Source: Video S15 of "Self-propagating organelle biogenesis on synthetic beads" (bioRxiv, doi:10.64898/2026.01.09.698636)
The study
The authors inject 1 µm synthetic beads, coated to capture chosen centrosome assembly proteins, into living early Drosophila embryos, where nuclei divide rapidly and near-synchronously in a shared cytoplasm, and compare the beads with the embryo's own centrosomes.

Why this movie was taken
It tests the role of Plk4, a kinase regarded as the master regulator of centriole formation. Anti-GFP-Nanobody beads were co-injected with Plk4 double-stranded RNA (RNAi) into an embryo expressing Sas-6-GFP and Ana2-GFP (green; captured by the beads and also present at centrosomes) and Jupiter-mCherry (magenta; microtubules). Single panel. Black asterisks mark beads of interest; white arrowheads mark two endogenous centrosomes. Spinning-disk confocal, maximum-intensity projections. The clock is min:s from the first image, taken about 30-45 min after injection; it runs 00:00 to 17:30, about 30 s per frame. Scale bar 5 µm.

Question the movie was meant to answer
When Plk4 is depleted, how do the beads and the endogenous centrosomes behave as the embryo cycles, in terms of microtubules and of any new particles?

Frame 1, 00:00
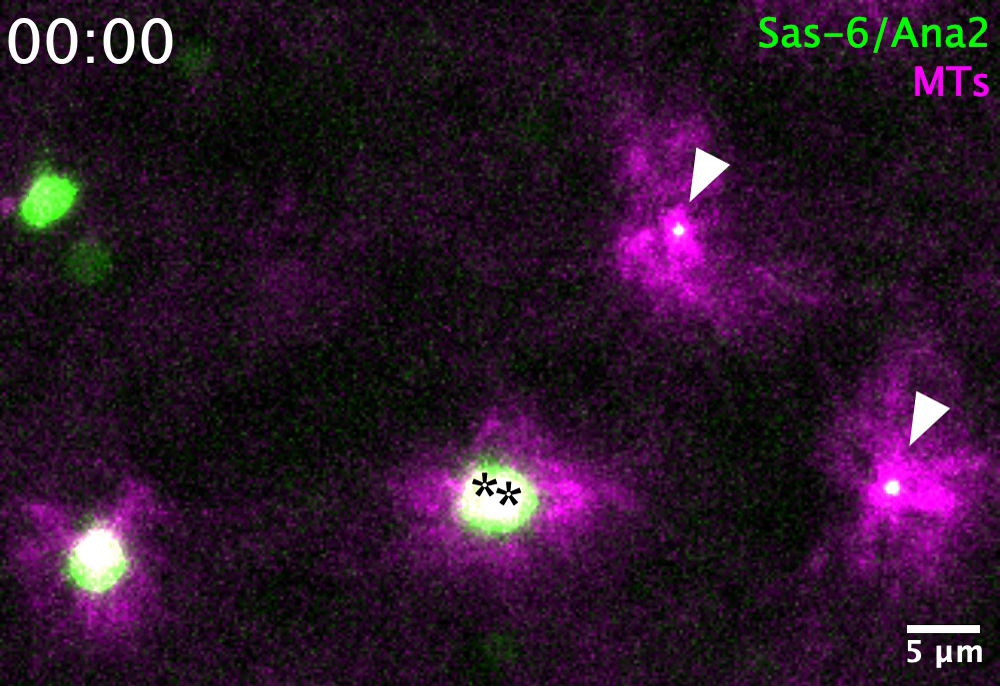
The early *Drosophila* embryo is a syncytium in which nuclei and centrosomes share one cytoplasm and cycle every several minutes. Normally, Plk4 marks one site on each mother centriole, where phosphorylated Ana2 binds Sas-6 to build the cartwheel of a single daughter. Mother centrioles also gather pericentriolar material, which nucleates microtubules, and centriole pairs separate each cycle so that every nucleus gets two centrosomes. The Nanobody beads concentrate Sas-6-GFP and Ana2-GFP without a centriole underneath. With Plk4 depleted, the movie asks whether beads can still organise microtubules and give rise to new particles, and whether endogenous centrosomes can still duplicate.

At the start, the asterisked beads, apparently two in contact, already organise an aster: Jupiter-mCherry marks microtubules radiating from their Sas-6/Ana2-rich surface. The bead to their left does the same, but another heavily loaded bead has almost no microtubules, so captured cartwheel protein alone does not guarantee an aster. Each arrowed centrosome shows one resolvable Sas-6/Ana2 dot within a microtubule aster. They lie over 20 µm apart with no spindle between them, so they are probably not partners. Single dots fit failed duplication, but a closely engaged centriole pair would look the same. Without a DNA marker, the cycle stage is uncertain, and no separate particles are evident beside the beads.

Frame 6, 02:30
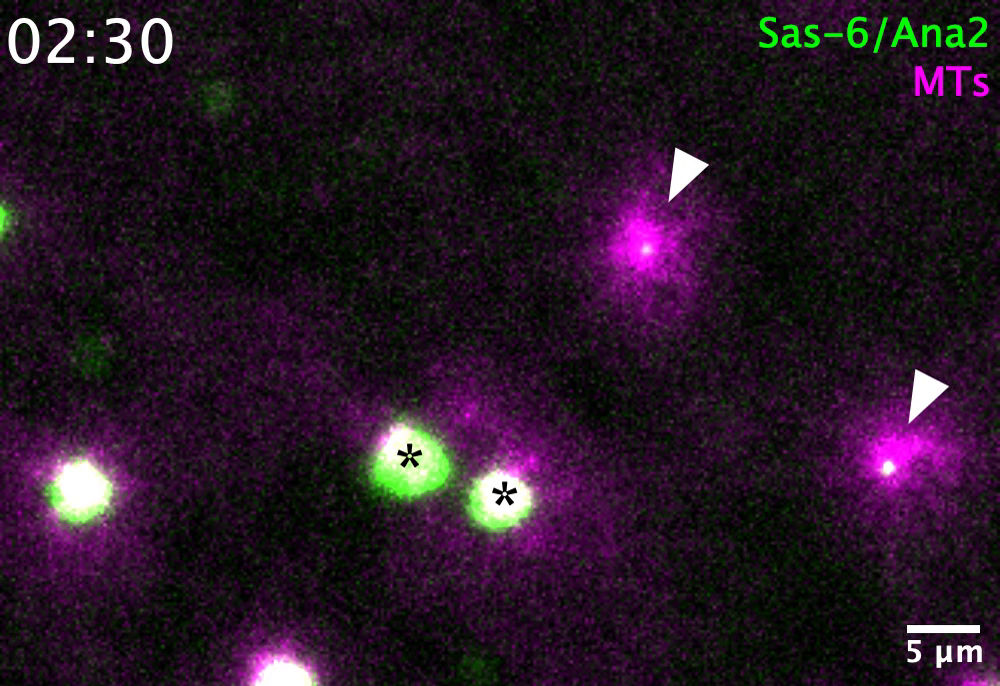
The cytoplasm is remodelling its microtubules at beads and centrosomes together. Long, spread-out microtubules give way by about 01:30 to denser, shorter asters around both endogenous centrosomes, while the arrays around the marked and left-hand beads shrink and weaken. Similar timing suggests a shared cell-cycle signal, probably mitotic kinases making microtubules shorter-lived, although no DNA or spindle confirms this.

The two asterisked beads stay close until 01:00, then part to about 7 µm between centres. The view is kept centred on one of them, so it cannot show directly which bead moves; neighbouring centrosomes and beads shift the same way as the departing bead, so both probably move apart. Motors or growing microtubules probably push or pull them, as they do centrosome pairs, but cytoplasmic flow could contribute. These beads were already present, so their parting is not duplication.

Each centrosome still shows one Sas-6/Ana2 dot, and no bead has clearly shed a particle. The bead noted earlier as nearly microtubule-free showed strong Jupiter signal on one side by 01:00, so that state was not fixed, or focus hid the signal.

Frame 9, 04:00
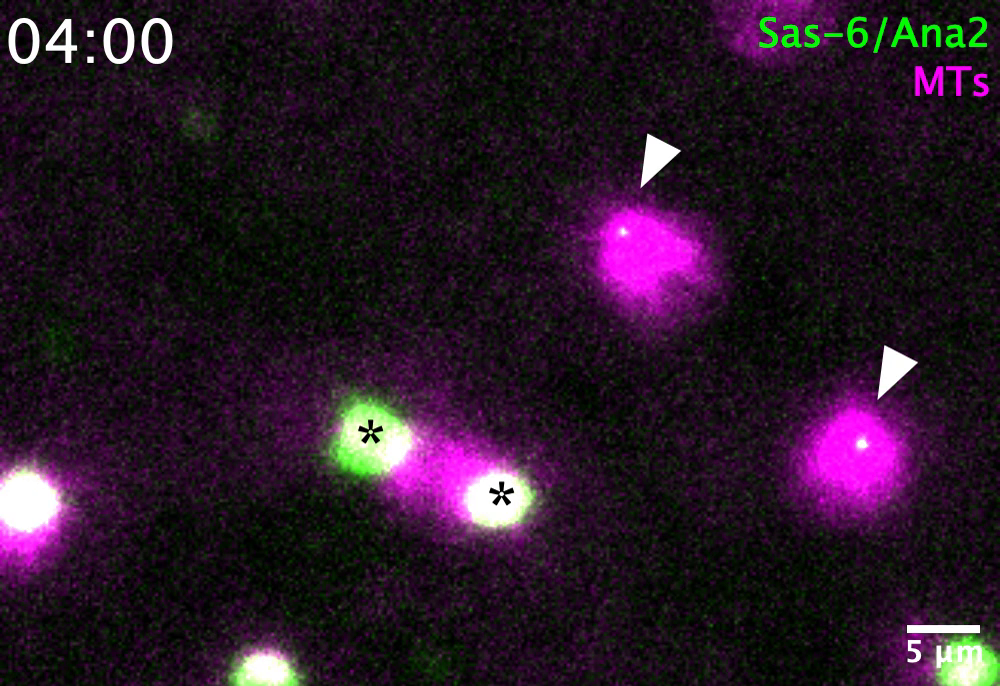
The cytoplasm has probably entered mitosis. Around both arrowed centrosomes, microtubules thicken sharply between 03:00 and 04:00 into compact, dense masses, as expected when nuclear envelopes break down and microtubules reach the chromosomes. Each mass still contains one Sas-6/Ana2 dot, and at the upper centrosome it sits at the edge, with most microtubules to one side. This looks like a monopolar spindle: a nucleus with one centrosome and no opposing pole, strengthening the case that Plk4 loss blocked duplication. Chromosomes are unlabelled, so that remains an inference.

The asterisked beads drift apart to about 10 µm, and by 04:00 a microtubule array bridges them, concentrated between the beads rather than all around. They probably act as two poles of a spindle-like structure, perhaps around a captured nucleus, although overlapping asters could look similar. The left-hand bead also gains microtubules on one side. Beads and centrosomes thus respond to the same cycle, and no bead has visibly released a new particle.

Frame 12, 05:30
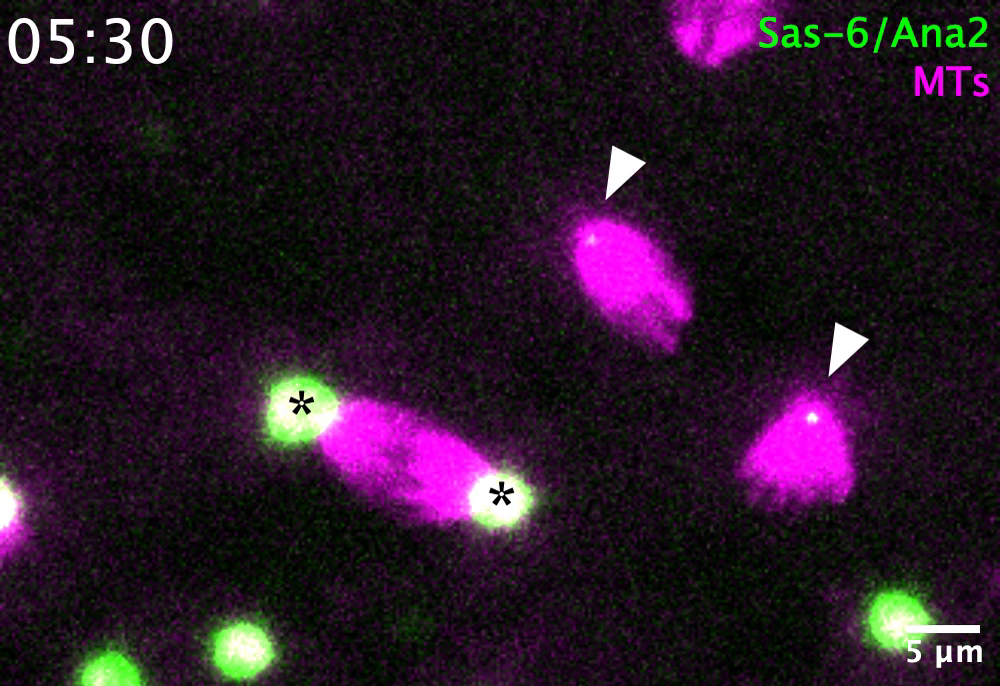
The syncytium is now assembling mitotic spindles, and the number of poles determines their shape. The asterisked beads act as the two poles of a bipolar spindle: between 04:00 and 05:30 they separate steadily from about 10 to 15 µm, while the bridge becomes a dense, tapered microtubule array focused toward each bead. Its darker middle is probably where chromosomes exclude microtubules, making simple overlapping asters less likely. Sliding motors such as kinesin-5, with outward pole forces, probably drive the separation, though chromosomes are unlabelled.

Each arrowed centrosome instead builds a one-sided, roughly conical array. Its single Sas-6/Ana2 dot lies near the narrow end, and microtubules fan toward a ragged opposite edge, with no dot there. This strengthens the monopolar-spindle reading and fits failed duplication under Plk4 depletion. The bead spindle is bipolar because two pre-existing beads pair up, not because a bead duplicated; no new particle is visible. Nearby beads with little Jupiter signal show that not every bead becomes a pole.

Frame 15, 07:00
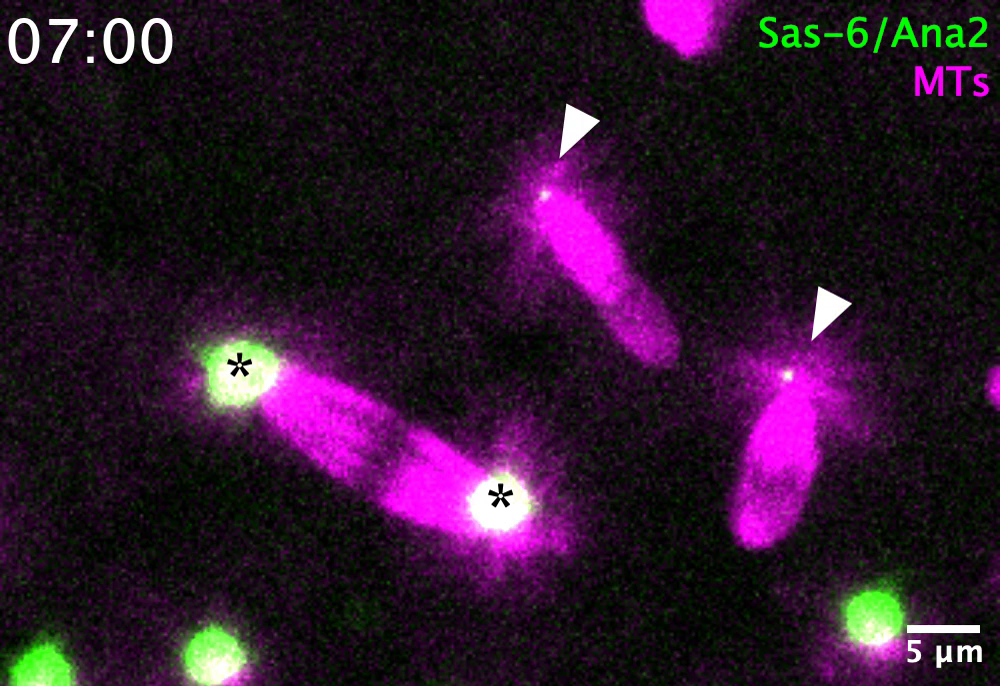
The system completes its spindles and is probably entering anaphase by 07:00, with microtubules sliding apart as mitotic kinase activity falls. The bead spindle lengthens from about 15 to 20 µm between bead centres, keeping a darker central zone. Astral microtubules begin to show at 06:30 and by 07:00 spread outward from both beads, most clearly the right one, suggesting that microtubules can again grow long in the cytoplasm.

Around each arrowed centrosome, the ragged fan first closes, by about 06:00 at the upper one and 06:30 at the lower, before the asters expand, so the second end forms before the anaphase-like stretch. From dot to far end these arrays lengthen over the interval from roughly 9 to 14 µm and 6 to 12 µm. The far ends gain neither an aster nor a Sas-6/Ana2 dot. The strictly monopolar reading therefore needs revising: motors and crosslinkers probably gather the far microtubules into a weaker, acentrosomal second pole. In parthenogenetic Drosophila ananassae embryos, bipolar spindles with an aster at only one pole form and segregate chromosomes (PMC9910410); whether they do so here is unknown without a DNA label.

Each centrosome still has one dot, consistent with failed duplication, and no bead has visibly released a particle.

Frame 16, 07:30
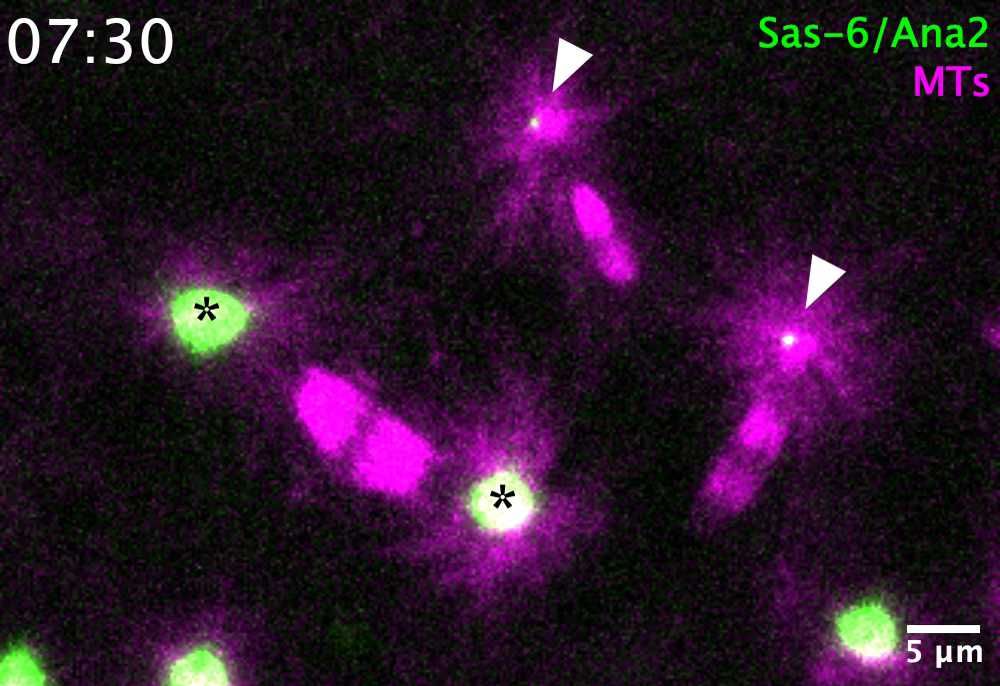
The system is moving from anaphase into telophase: pole-linked spindle microtubules are lost within 30 s, while a central spindle persists. Between the asterisked beads, the continuous array becomes a dense block about 11 µm long, cut across by a thin dark line and detached from both beads. That line is probably the antiparallel overlap, where packed crosslinkers may exclude Jupiter; the new gaps probably hold the segregated chromosomes, though DNA is unlabelled. The beads move from about 20 to 24 µm apart and keep their asters, probably pulled outward by cortical dynein or pushed by midzone sliding; because the view follows the right bead, the share moved by each cannot be read directly.

Both arrowed centrosomes leave a similar but narrower two-part midzone, supporting the bipolar reading with one acentrosomal pole. Each centrosome's dot lies about 4-5 µm from its midzone in a broad aster, still with one Sas-6/Ana2 dot, while the far end has neither aster nor dot. No bead has visibly released a particle.

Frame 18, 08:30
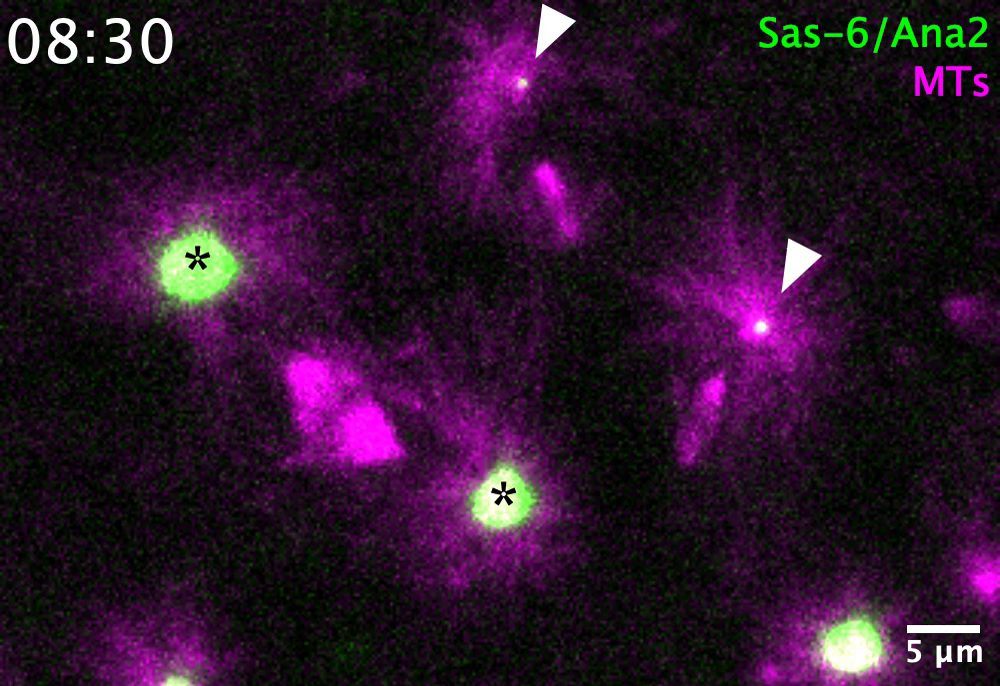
The system is progressing through telophase: the midzones are being taken down while the asters persist, as expected once mitotic kinase activity is low. Around the arrowed centrosomes, both midzones thin and shorten, from roughly 8-9 to 6-7 µm, and lose Jupiter signal, especially in the half farther from the centrosome. Microtubule loss probably combines with tighter bundling. The bead spindle's thicker midzone shortens only slightly and narrows at its dividing line, with flared outer ends, so it is probably dismantling more slowly because it began with more microtubules.

The asterisked beads slow their separation, from about 24 to 26 µm, with most movement before 08:00, so the outward pulling or sliding is nearly spent. Their asters become more diffuse, whereas the lower centrosome extends longer, distinct microtubules, showing that it remains an active organiser.

Each arrowed centrosome still has one Sas-6/Ana2 dot. After normal duplication, a centriole pair often begins to separate around this stage; no such splitting is visible, no dot appears at the far spindle ends, and no bead has clearly released a particle.

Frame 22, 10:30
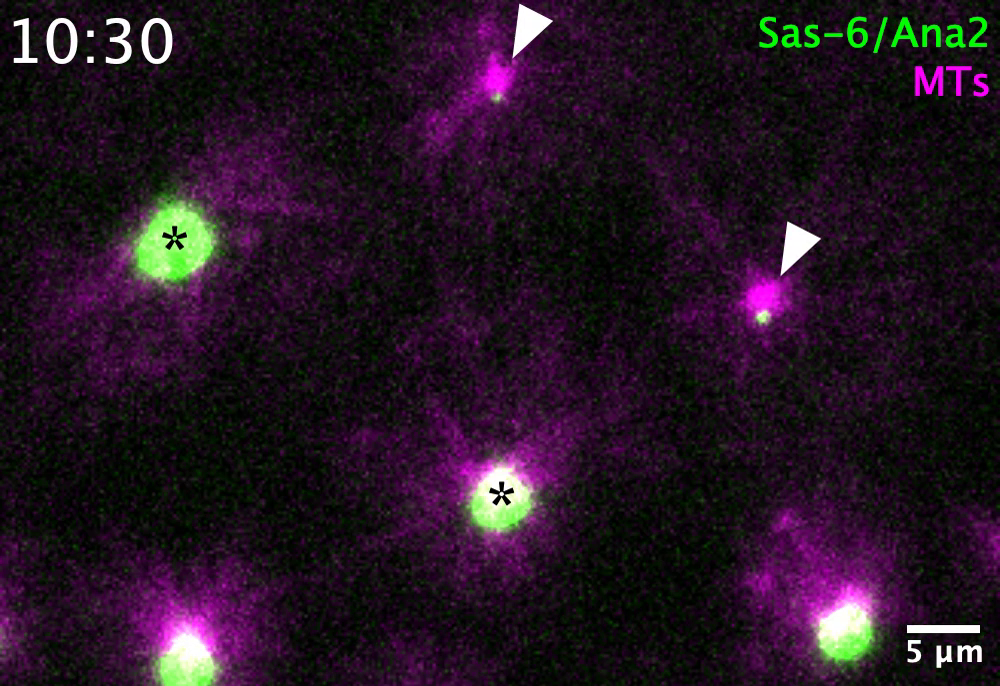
The syncytium is completing mitotic exit and probably entering the next interphase. The midzones disassemble: those near the arrowed centrosomes are almost gone by 09:00-09:30, while the bead spindle's larger one fades by 09:30 and is essentially lost by 10:00. Early embryonic nuclei divide without cytokinesis, so these bundles need not be retained.

The asters outlast the midzones, spreading widely around 09:00-09:30 before thinning by 10:30. As they thin, each centrosome gathers Jupiter signal into a compact patch, probably short microtubules on pericentriolar material. The patch seems to sit beside the Sas-6/Ana2 dot, but most beads show Jupiter displaced the same way, so movement between channels probably explains much of that offset. The left asterisked bead briefly gains surface Jupiter signal, then loses it; its partner keeps more. The pair separates only slightly, to about 28 µm.

By 10:30 two small Jupiter-rich foci lie next to the unmarked lower-right bead, without a visible Sas-6/Ana2 dot. Each centrosome still shows one dot through telophase, the stage when centrosomes in an undepleted embryo of the same study resolve into two. Duplication therefore still appears blocked after this division, and no bead has released a Sas-6/Ana2-positive particle.

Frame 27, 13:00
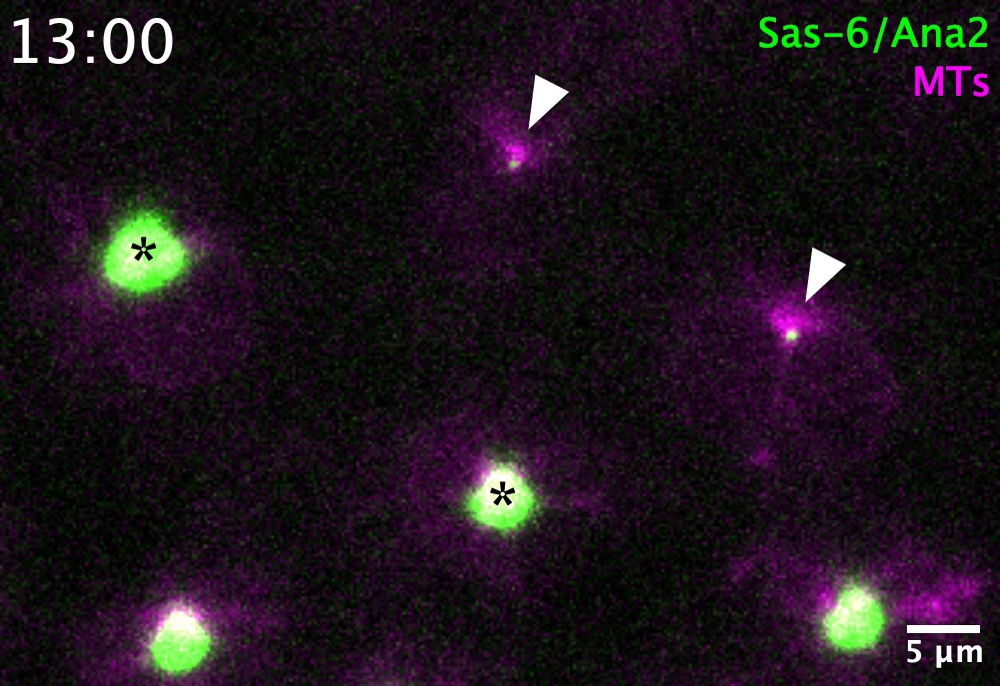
The embryo is probably moving from interphase toward its next mitosis, clearing its long astral microtubules. Asters around both centrosomes and the asterisked beads shrink mainly between 11:00 and 12:30. The compact Jupiter patches beside the centrosomes then dim too, much like the bead asters weakening before the last spindle assembled. The left bead briefly regains Jupiter signal around 11:00-12:00, then loses most of it.

Faint rounded domains emerge from about 12:30, probably re-formed nuclei beginning to admit Jupiter, though no DNA or envelope marker confirms this. By 13:00 one lies beside the left bead and a fainter one beside the upper centrosome, but two meet at the lower centrosome, on either side of its single dot. One organiser thus probably already serves two nuclei, where each nucleus would normally have two centrosomes.

Each centrosome still has one Sas-6/Ana2 dot, strengthening the case for blocked duplication. Around the unmarked lower-right bead, several small Jupiter foci move away from its surface and persist for minutes, and from 11:30 a larger one appears and becomes elongated. None shows detectable Sas-6/Ana2. They may be microtubule clusters, but in undepleted embryos of the same study new particles can start with little Sas-6/Ana2, so the missing dot does not exclude a weak particle.

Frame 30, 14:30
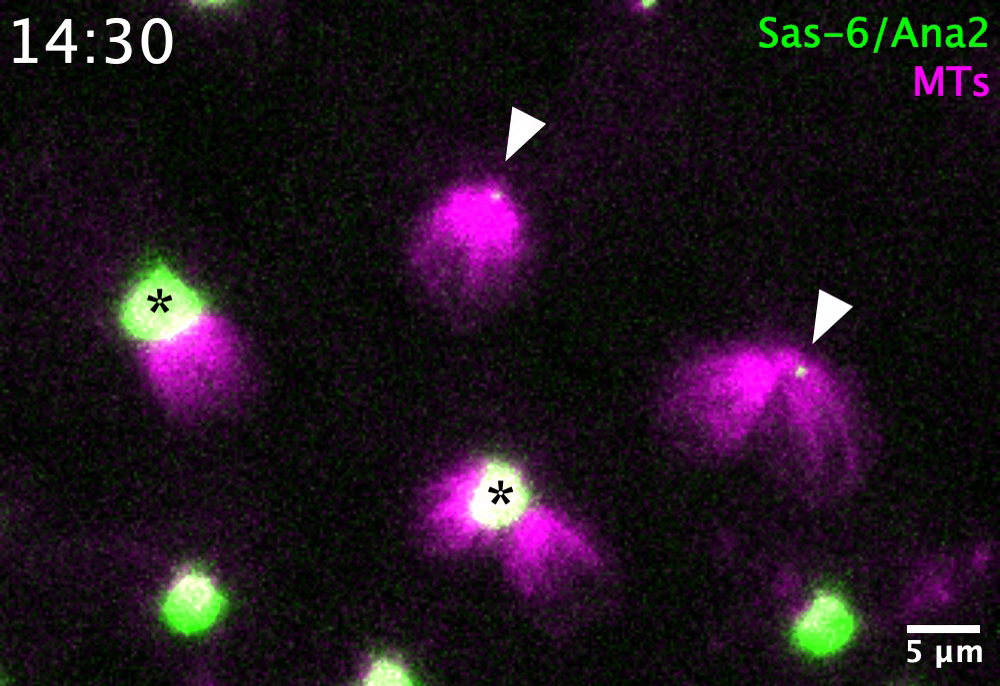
The syncytium is entering its second recorded mitosis, about 10 min after the first, and this time each organiser works alone. Jupiter signal rebuilds at both centrosomes and both asterisked beads by 13:30. Microtubules then invade the adjacent rounded domains by 14:00 and fill them with dense fans by 14:30, probably as nuclear envelopes become permeable. The beads no longer share a spindle: they remain about 27 µm apart with no bridge.

The left bead and upper centrosome each form one one-sided array, whereas the right bead and lower centrosome each form two lobes, one filling about 30 s before the other. At the lower centrosome the lobes fill the two domains seen earlier, so these two organisers probably each captured two nuclei, perhaps including ones left without a centrosome after the last division, although a lobed nucleus could look similar. In parthenogenetic Drosophila ananassae embryos, a one-aster division leaves one daughter nucleus without an organiser, and two spindles often share an aster in the next cycle (PMC9910410).

Each centrosome still has one Sas-6/Ana2 dot at the fan's apex, so failed duplication now spans two mitotic entries. The foci near the lower-right bead fade without gaining a Sas-6/Ana2 dot or an aster, and the lower unmarked beads build no comparable array.

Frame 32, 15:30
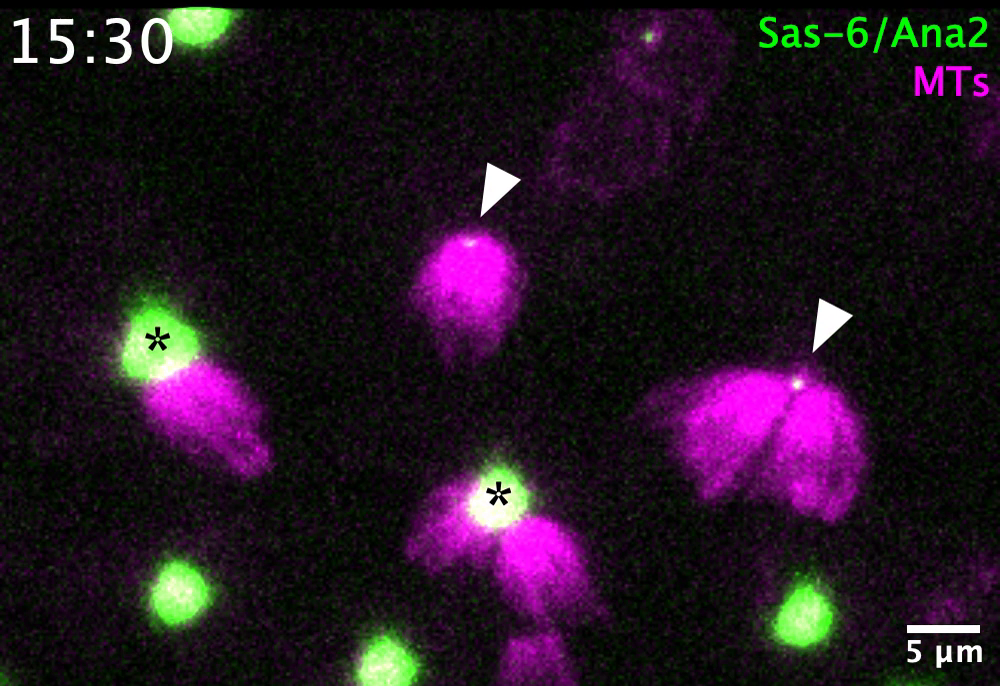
The second mitosis is advancing from loose fans to compact spindle-like arrays. Between 14:30 and 15:30, both lobes at the lower centrosome become dense and well bounded but stay split by a dark cleft, sharing one Sas-6/Ana2 dot at their apex. The upper centrosome's single array also condenses. The left bead's array lengthens from roughly 6 to 9-10 µm and narrows at its far end, as does one lobe at the right bead. Motors and crosslinkers are probably again gathering the far microtubules into acentrosomal poles.

Above the upper centrosome, another single dot comes into view with two faint, Jupiter-outlined rounded domains, which are probably nuclei earlier in mitotic entry. They strengthen the idea that one organiser can hold two nuclei, and suggest neighbours are slightly out of phase. Below the right bead, Jupiter first marks a faint patch at 15:00 that becomes a denser array by 15:30, without a visible dot or bead and separated from the bead's lobe by a dark gap. It could be a neighbouring acentrosomal array or the far half of that lobe's spindle; the field cuts it off.

Neither arrowed centrosome has gained a second dot, and no bead has visibly released a particle.

